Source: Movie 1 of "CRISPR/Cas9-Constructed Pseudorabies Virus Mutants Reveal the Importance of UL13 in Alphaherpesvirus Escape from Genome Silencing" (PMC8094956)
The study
The authors made pseudorabies virus (PRV) mutants with CRISPR/Cas9, some with fluorescent tags on the tegument proteins UL13 or VP16, and tested what UL13 does in genome silencing in neurons and where the tagged proteins are in axons relative to capsids.

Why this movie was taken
It shows the parental virus, PRV 180, for comparison with the tagged mutants. Superior cervical ganglion neurons from embryonic rats were grown in three-compartment chambers, and 10^6 PFU of virus was added to the compartment holding the axon ends. PRV 180 carries mRFP1 fused to the capsid protein VP26, so red puncta report capsids. UL13 and VP16 are untagged. Single panel, red channel only, so axons are not outlined; 60x widefield fluorescence, 37°C. The methods give about 4 frames per second for single-colour movies, but no clock or scale bar is printed here. The exact time after infection and the direction of the cell bodies in the frame are not stated. Identified by file order and the red-only image.

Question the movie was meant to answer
Do the labelled capsids change position in the axons, and if so how, in which direction and what fraction of them?

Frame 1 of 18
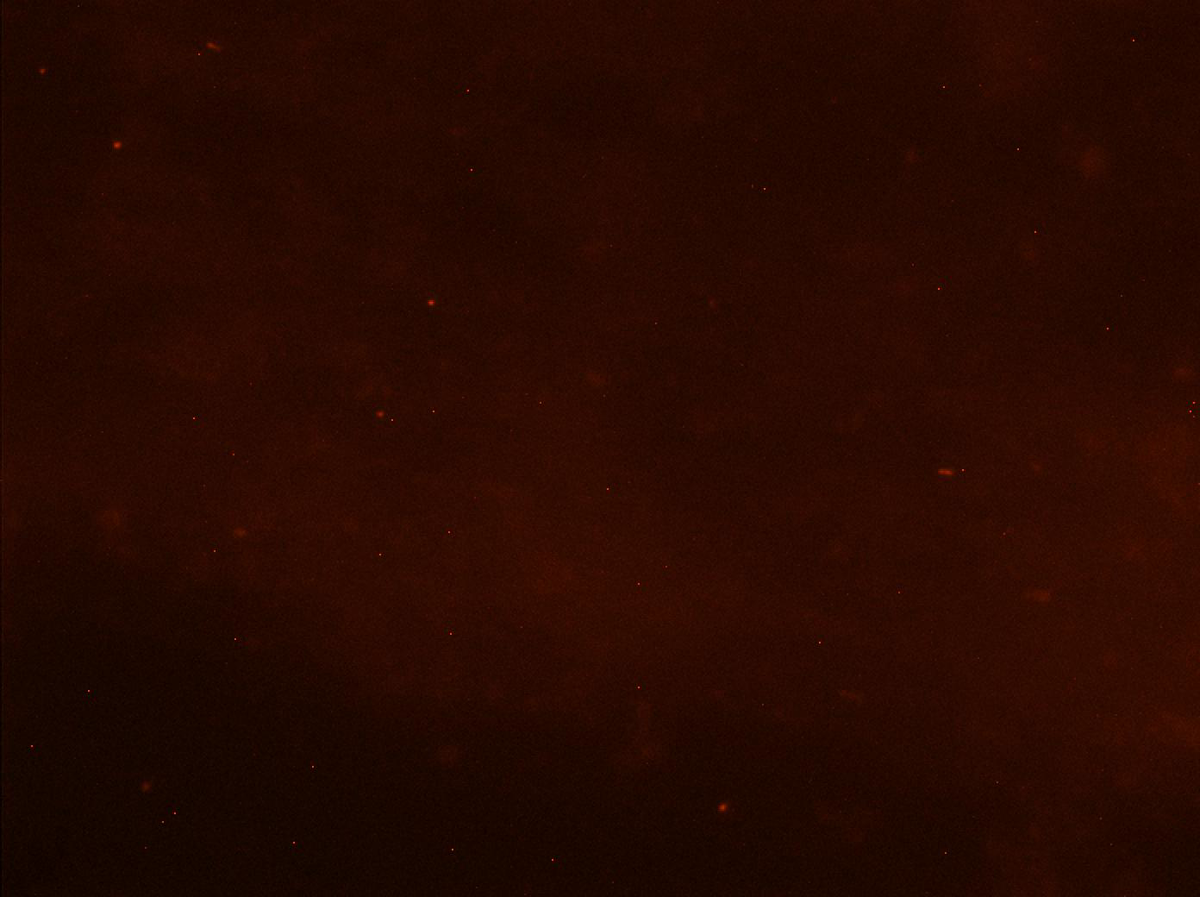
Rat sympathetic neurons have received PRV at their axon ends, so capsids entering there must travel a long axon to reach the nuclei in the cell bodies. From other work, the viral envelope fuses with the axon membrane, much of the outer tegument is shed, and inner tegument proteins such as pUL36 link the capsid to dynein. Axonal microtubules point their plus ends outward, so dynein carries capsids toward the soma, with pauses and brief kinesin-driven reversals. The mRFP1-VP26 label sits in many copies on each capsid, bright enough to follow single particles; whether this parental virus travels normally sets the baseline for the tagged UL13 and VP16 mutants.

At this moment the axons hold a sparse set of capsids, consistent with incoming particles rather than abundant progeny. Some are compact, round spots, probably paused or still bound at the surface. A few are short streaks lying roughly along a shared axis, probably capsids that moved during the exposure along parallel axons, although neighbouring capsids or clumps could look similar. The hazier patches are probably out-of-focus particles or autofluorescence, and the pinpoint dots are likely camera hot pixels, not to be counted as capsids. One frame cannot establish movement, direction or the moving fraction.

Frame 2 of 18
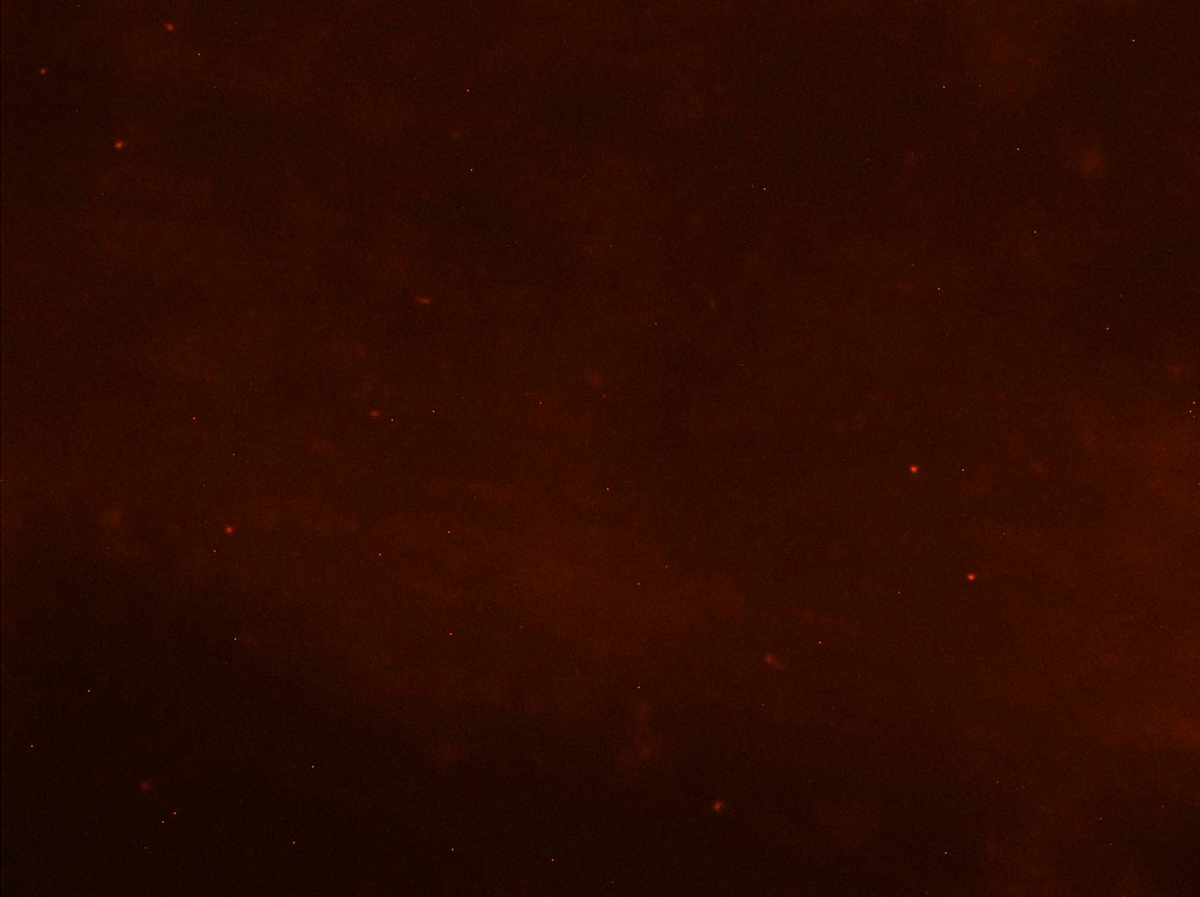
Capsids are being carried along the axons, and every clear displacement is in the same direction. That fits dynein drawing incoming capsids toward the cell bodies, although the soma's direction is unmarked, so retrograde transport remains an inference. Matching particles between frames, about eight of eleven trackable capsids advanced: four made long moves along the axis of their earlier streaks and four made much shorter ones. Three stayed essentially in place, which argues against drift of the whole culture and suggests paused or surface-bound particles.

Individual capsids also change pace. One that was streaked is now farther along and compact, probably slowed or paused, while a formerly round one has become a short streak as it begins to advance. Motors engaging and detaching, or obstacles on the microtubule, could cause this. Correcting the earlier note, at least two hazy, elongated patches were probably moving capsids out of focus, and not all round spots were paused.

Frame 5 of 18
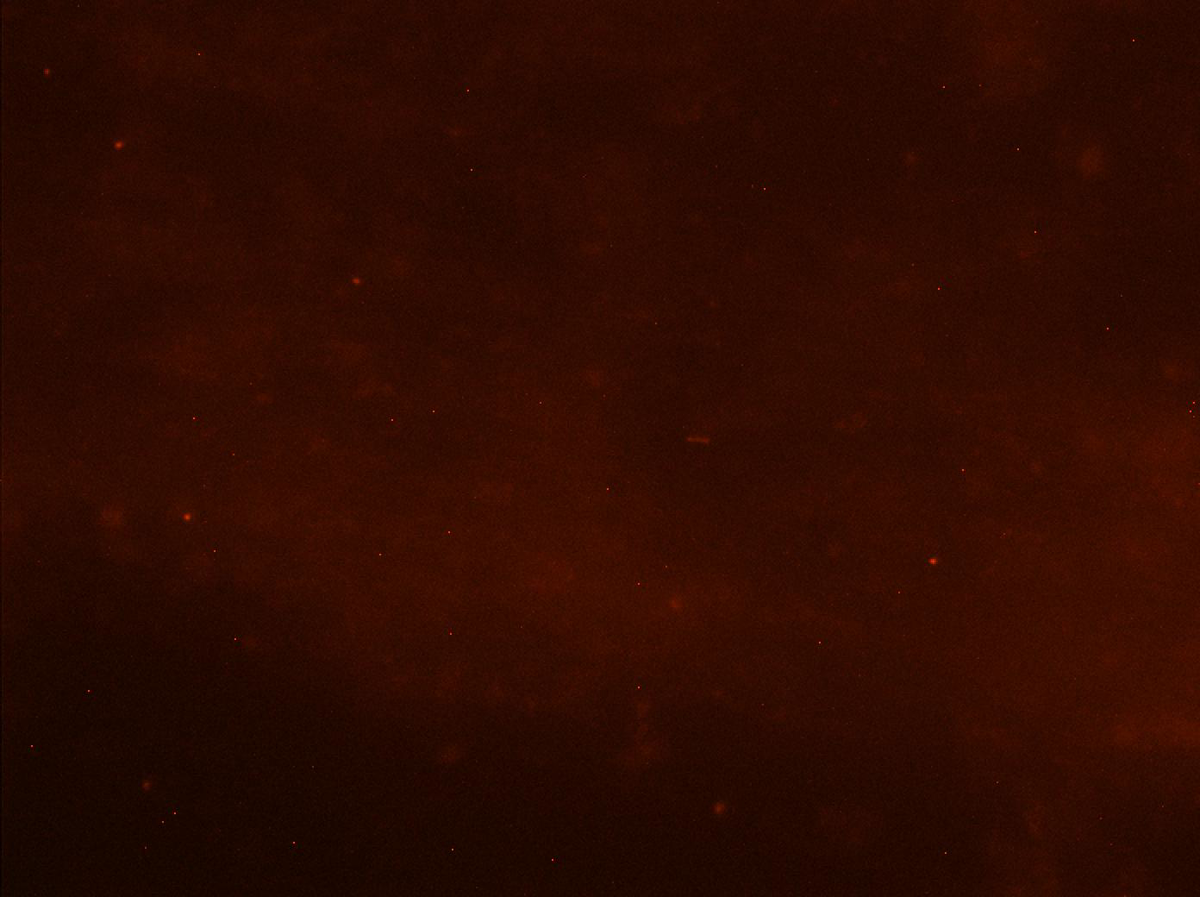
Capsid transport continues in the same direction, and all seven capsids that clearly advance over this interval do so without a visible reversal. Their pace, however, is individual. The longest runner leaves a compact, bright position, speeds up and reappears as a streak far along its path. Another slows step by step almost to a halt, one pauses and then resumes, and one gains speed. One leaves the field as a streak. Changing motor engagement, opposing kinesin or local obstacles could each explain this stop-and-go pattern. The strong one-way bias still favours dynein.

Four of the eleven followed since the previous frame hardly move, so at least one of the very short advances counted earlier was probably jitter. These could be surface-bound or stalled.

The fastest steps span many spot widths, which would be too fast for dynein at four frames per second, so the movie frames are probably spaced further apart.

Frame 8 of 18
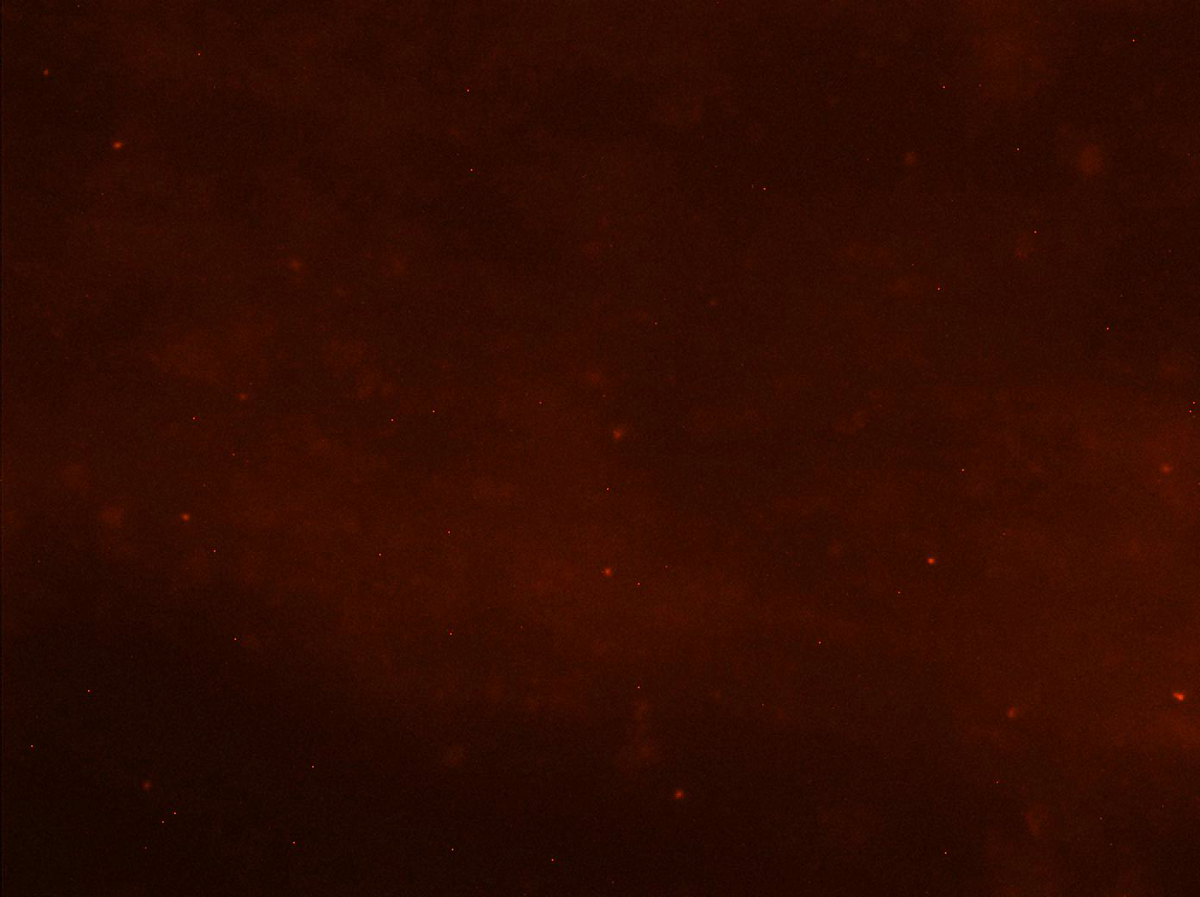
More capsids are arriving along the axons while several already in view slow down, and all net transport still runs one way, as expected for dynein carrying incoming particles to the soma. Three capsids enter from the rear, the side travel comes from, and each advances, one with a very long step. The supply therefore continues, so this is not one batch passing through.

Three capsids on separate paths take shorter steps each time, and one of them stops; their streaks or haze become compact spots. Another, almost still at first, speeds up steadily. Because some slow while others accelerate, a culture-wide loss of ATP is unlikely; local obstacles or changing motor engagement fit better.

Of ten capsids followed from the start, five advance, one only briefly, and five stay put. Counting the entrants, about eight of thirteen moved. The brightest stationary one shifts slightly back and forth, probably a tethered particle or weakly opposed motors rather than a true reversal.

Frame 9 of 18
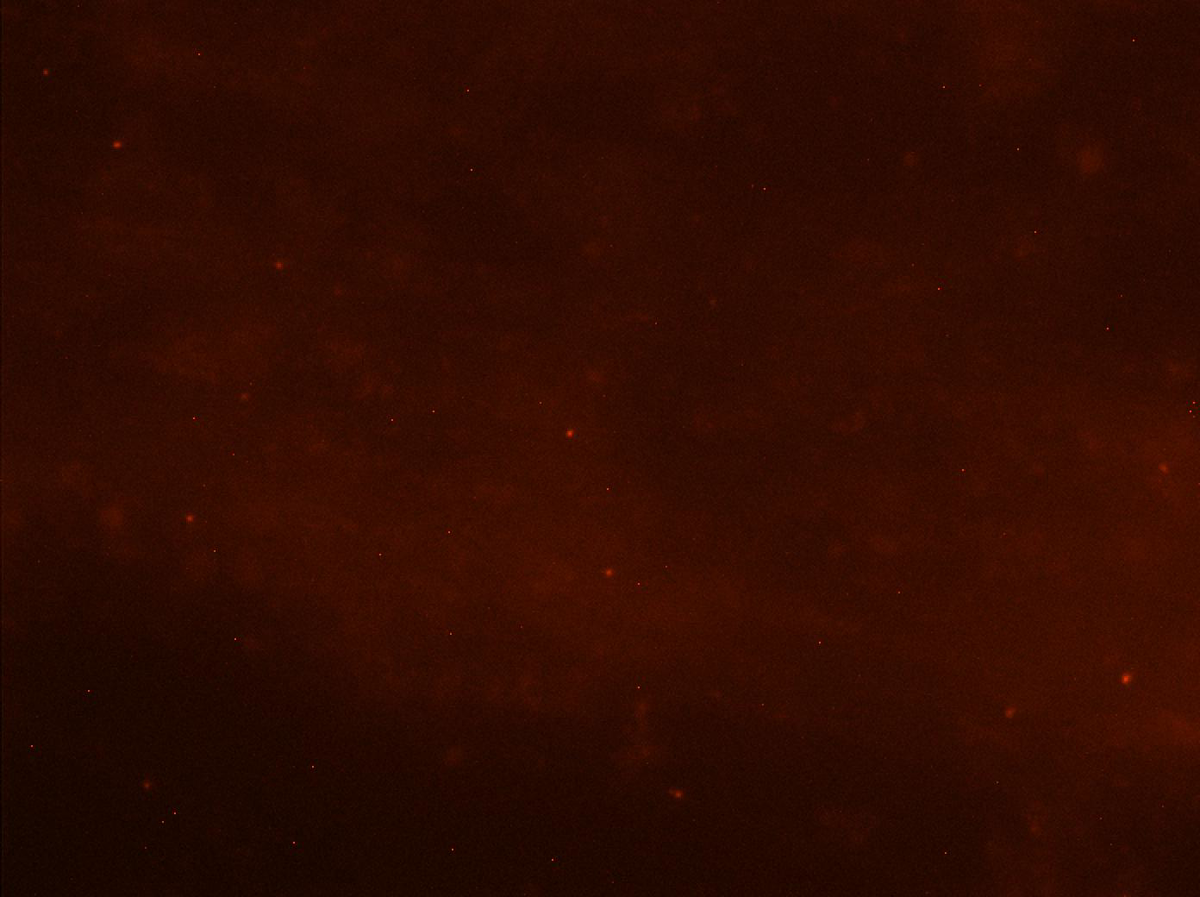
Dynein-like transport continues in the same direction, but over this single interval only a minority of capsids are clearly running. Of about thirteen followed, three advance: one central capsid and one recent entrant each make long steps of similar length, and a third makes a shorter one. A fourth probably ran as well: a bright, compact capsid vanishes and a hazy patch appears a similar distance ahead. It most likely followed its axon out of focus, since bleaching or disassembly would not be expected to shift the signal forward.

The similar long steps on separate paths suggest a common motor speed during active runs. The entrant's path is oblique, so the axons are not all parallel. The other nine shift too little to separate from jitter, including slight backward displacements that do not establish kinesin-driven reversals. The earlier eight of thirteen covered three intervals, so this lower count fits intermittent runs, not failing transport.

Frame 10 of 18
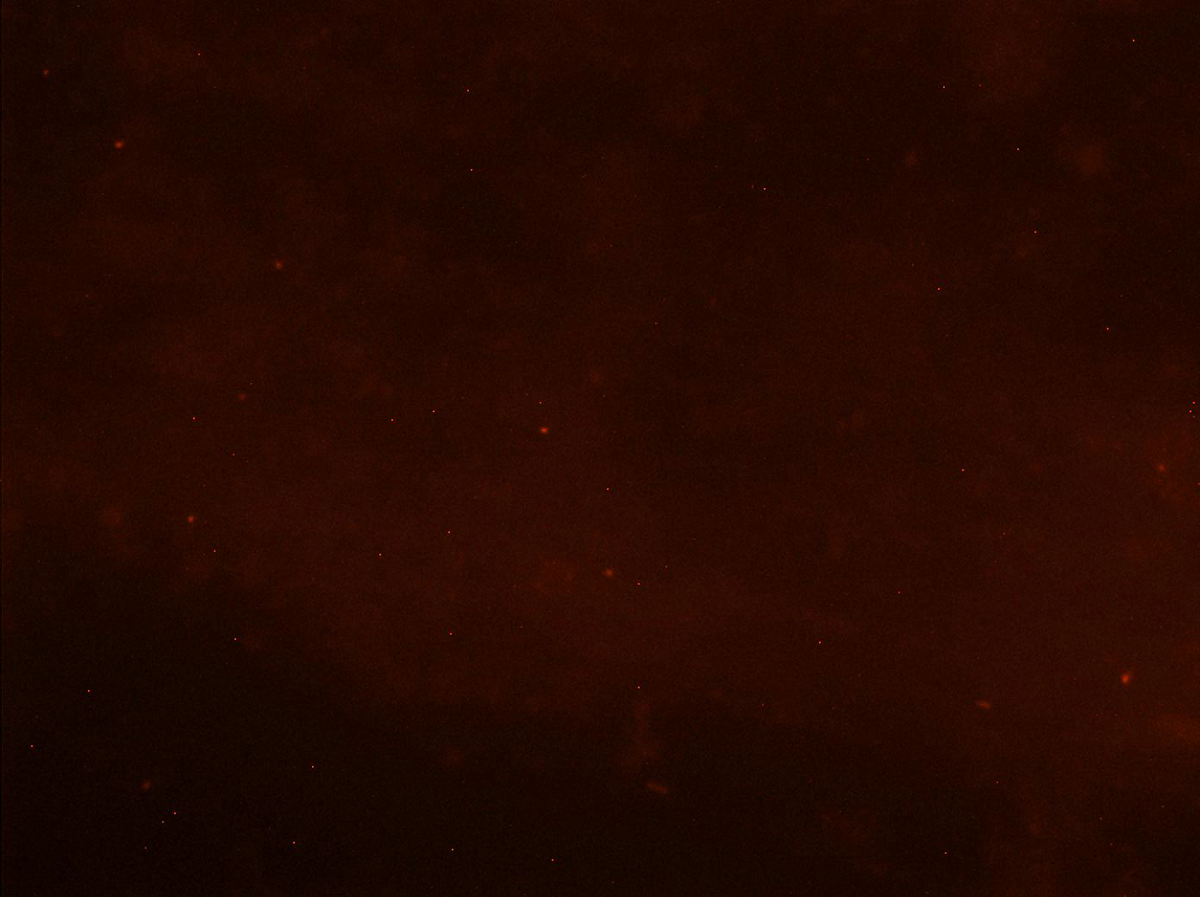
Three capsids are running while the rest of the population stays parked, but the runners have partly changed. The central capsid advances again in the same direction, only about half as far as in its last step. The bright entrant that had just run along an oblique axon now does not move at all. Ahead of it, a dimmer entrant that was parked in the last interval sets off and is streaked along its own oblique path. The lower-axon capsid, compact with a faint tail before, advances a similar distance and is also a streak, so both were moving while the shutter was open. The shared direction still fits dynein, with runs that start and end separately on each capsid.

The central capsid stays nearly compact despite its step, so it probably slowed or paused during the exposure. With one run halved and another ended within a single interval, average steps may hide stop-and-go movement, which weakens my earlier suggestion that similar steps reflect a common motor speed.

About nine of the twelve compact capsids shift no more than jitter, including the brightest one, and no reversal is convincing. Several hazy patches fade, but the whole field dims at once, which points to the illumination rather than capsid loss.

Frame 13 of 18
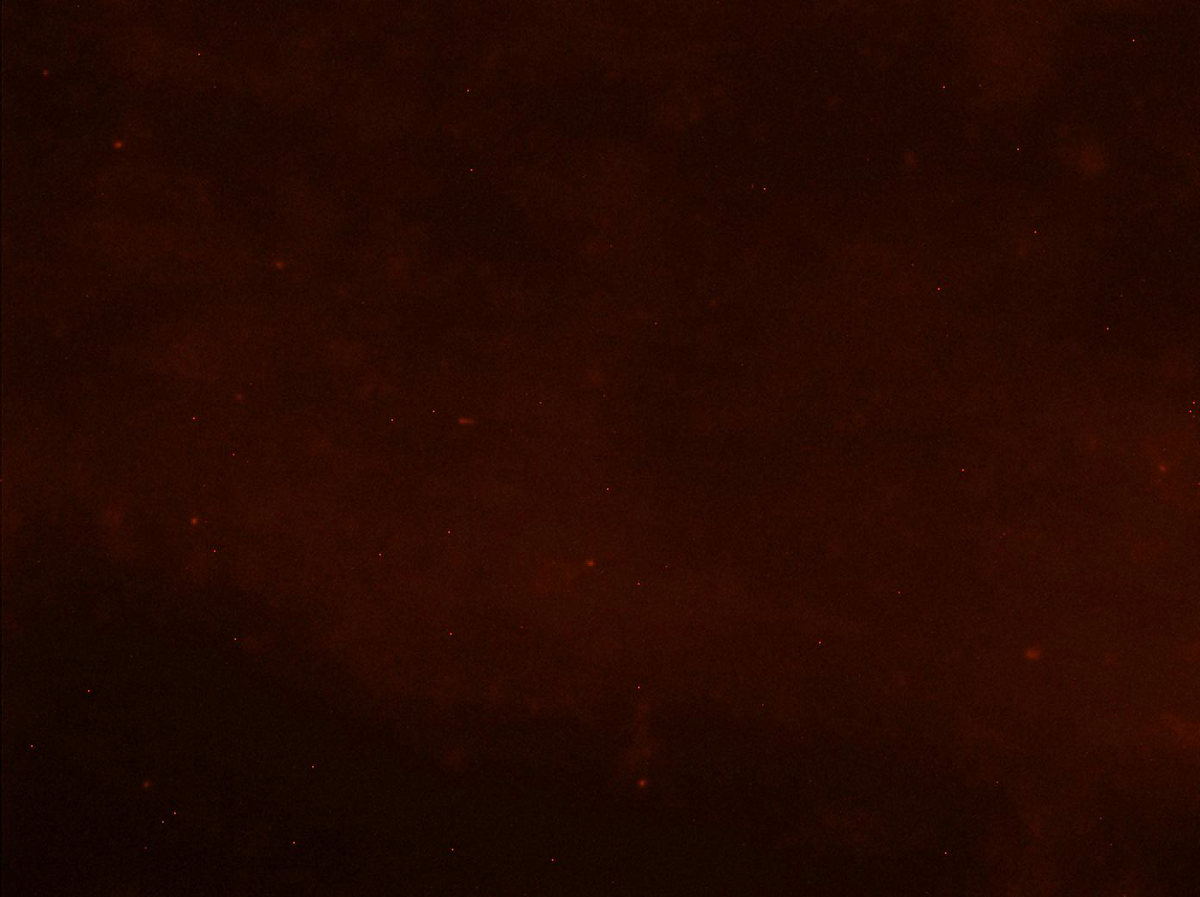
Parked capsids are restarting while established runners stall, so moving and stationary capsids exchange places in one population. Five of about twelve advance, all in the earlier direction. The brightest capsid, the entrant near the rear that had parked after its first run, leaves its spot slowly, makes one long step, then slows again. The central capsid creeps, then runs at a steady pace and ends as a streak, while a neighbour makes one brief advance and stops. Conversely, the dimmer entrant ahead of the brightest one leaps forward, slows and fades to a faint haze, probably leaving focus. Because it slows as others speed up, uneven frame timing cannot explain the pace changes; local motor engagement or obstacles can.

Two capsids move backward along their own paths. The lower-axon capsid advances, pauses for one interval, then slips back nearly two spot widths in one interval. A capsid parked near the leading side, which had begun edging back in the previous intervals, continues until it has retreated more than two spot widths, then starts to return. Other parked capsids do not share these shifts, so drift of the culture is excluded. Brief kinesin pulling could cause them, but slow creep and return also suit recoil of a tethered capsid or movement of the axon itself.

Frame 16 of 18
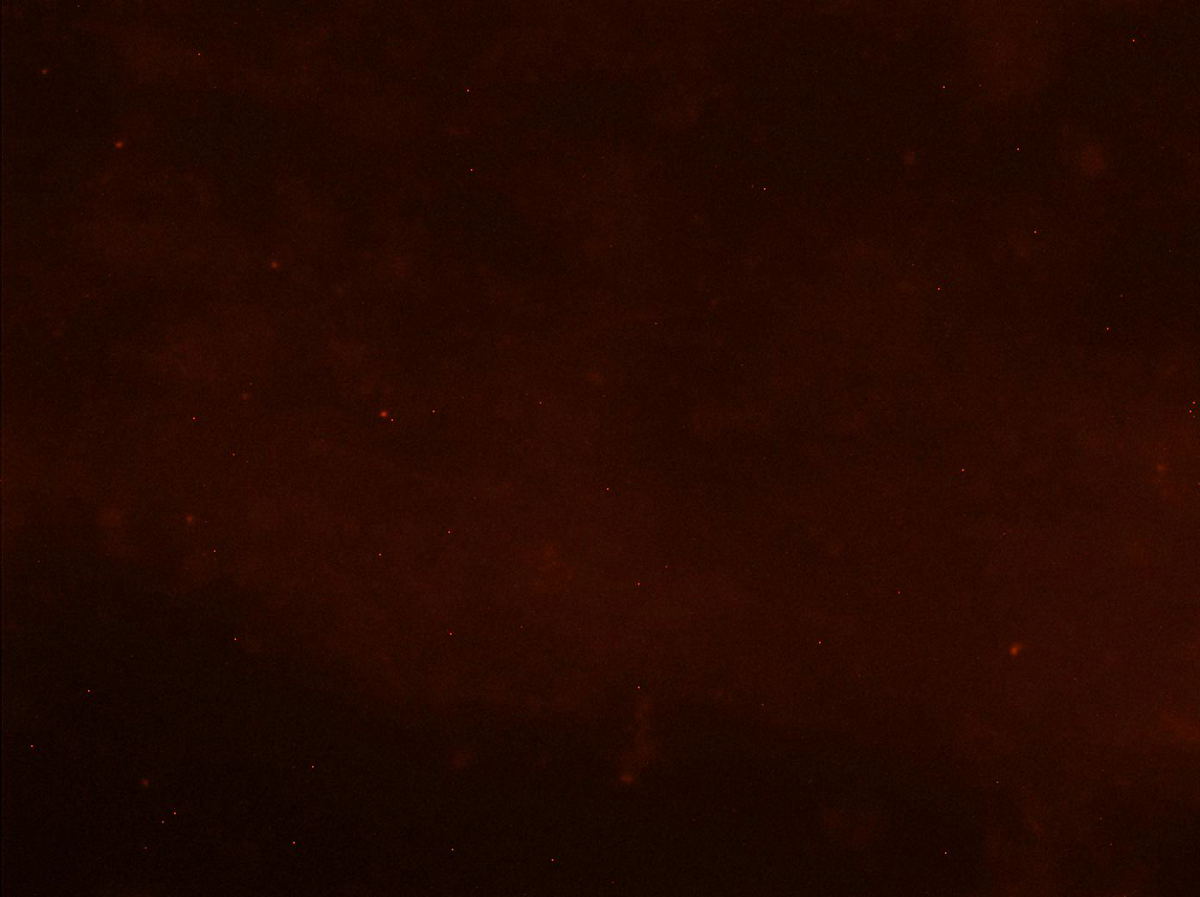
The capsids keep moving in stop-and-go fashion, with four of about eleven advancing, all in the established direction. The central capsid almost halts and tightens into a bright spot, then makes a long step as a streak, and is compact again after a shorter step. This ties streaks to motion during the exposure. While it halts, the brightest capsid, near the rear, makes one step and then parks, so each capsid starts and stops on its own. A temporary loss of motor engagement or a local obstacle would fit; these frames cannot separate them.

The lower-axon capsid, which had just slipped back, holds for one interval, regains the lost ground and then blurs as it creeps a little farther forward. Its backward slip was therefore brief and did not end its net forward travel. Another capsid moves ahead in similar steps while dimming to haze, probably following its axon out of focus, since its signal shifts as it fades.

The rest stay close to their places. The leading capsid that had crept backward recovers part of that distance, and one faint capsid edges about a spot width backward, too little to establish a kinesin-driven reversal. The one-way bias still fits dynein.

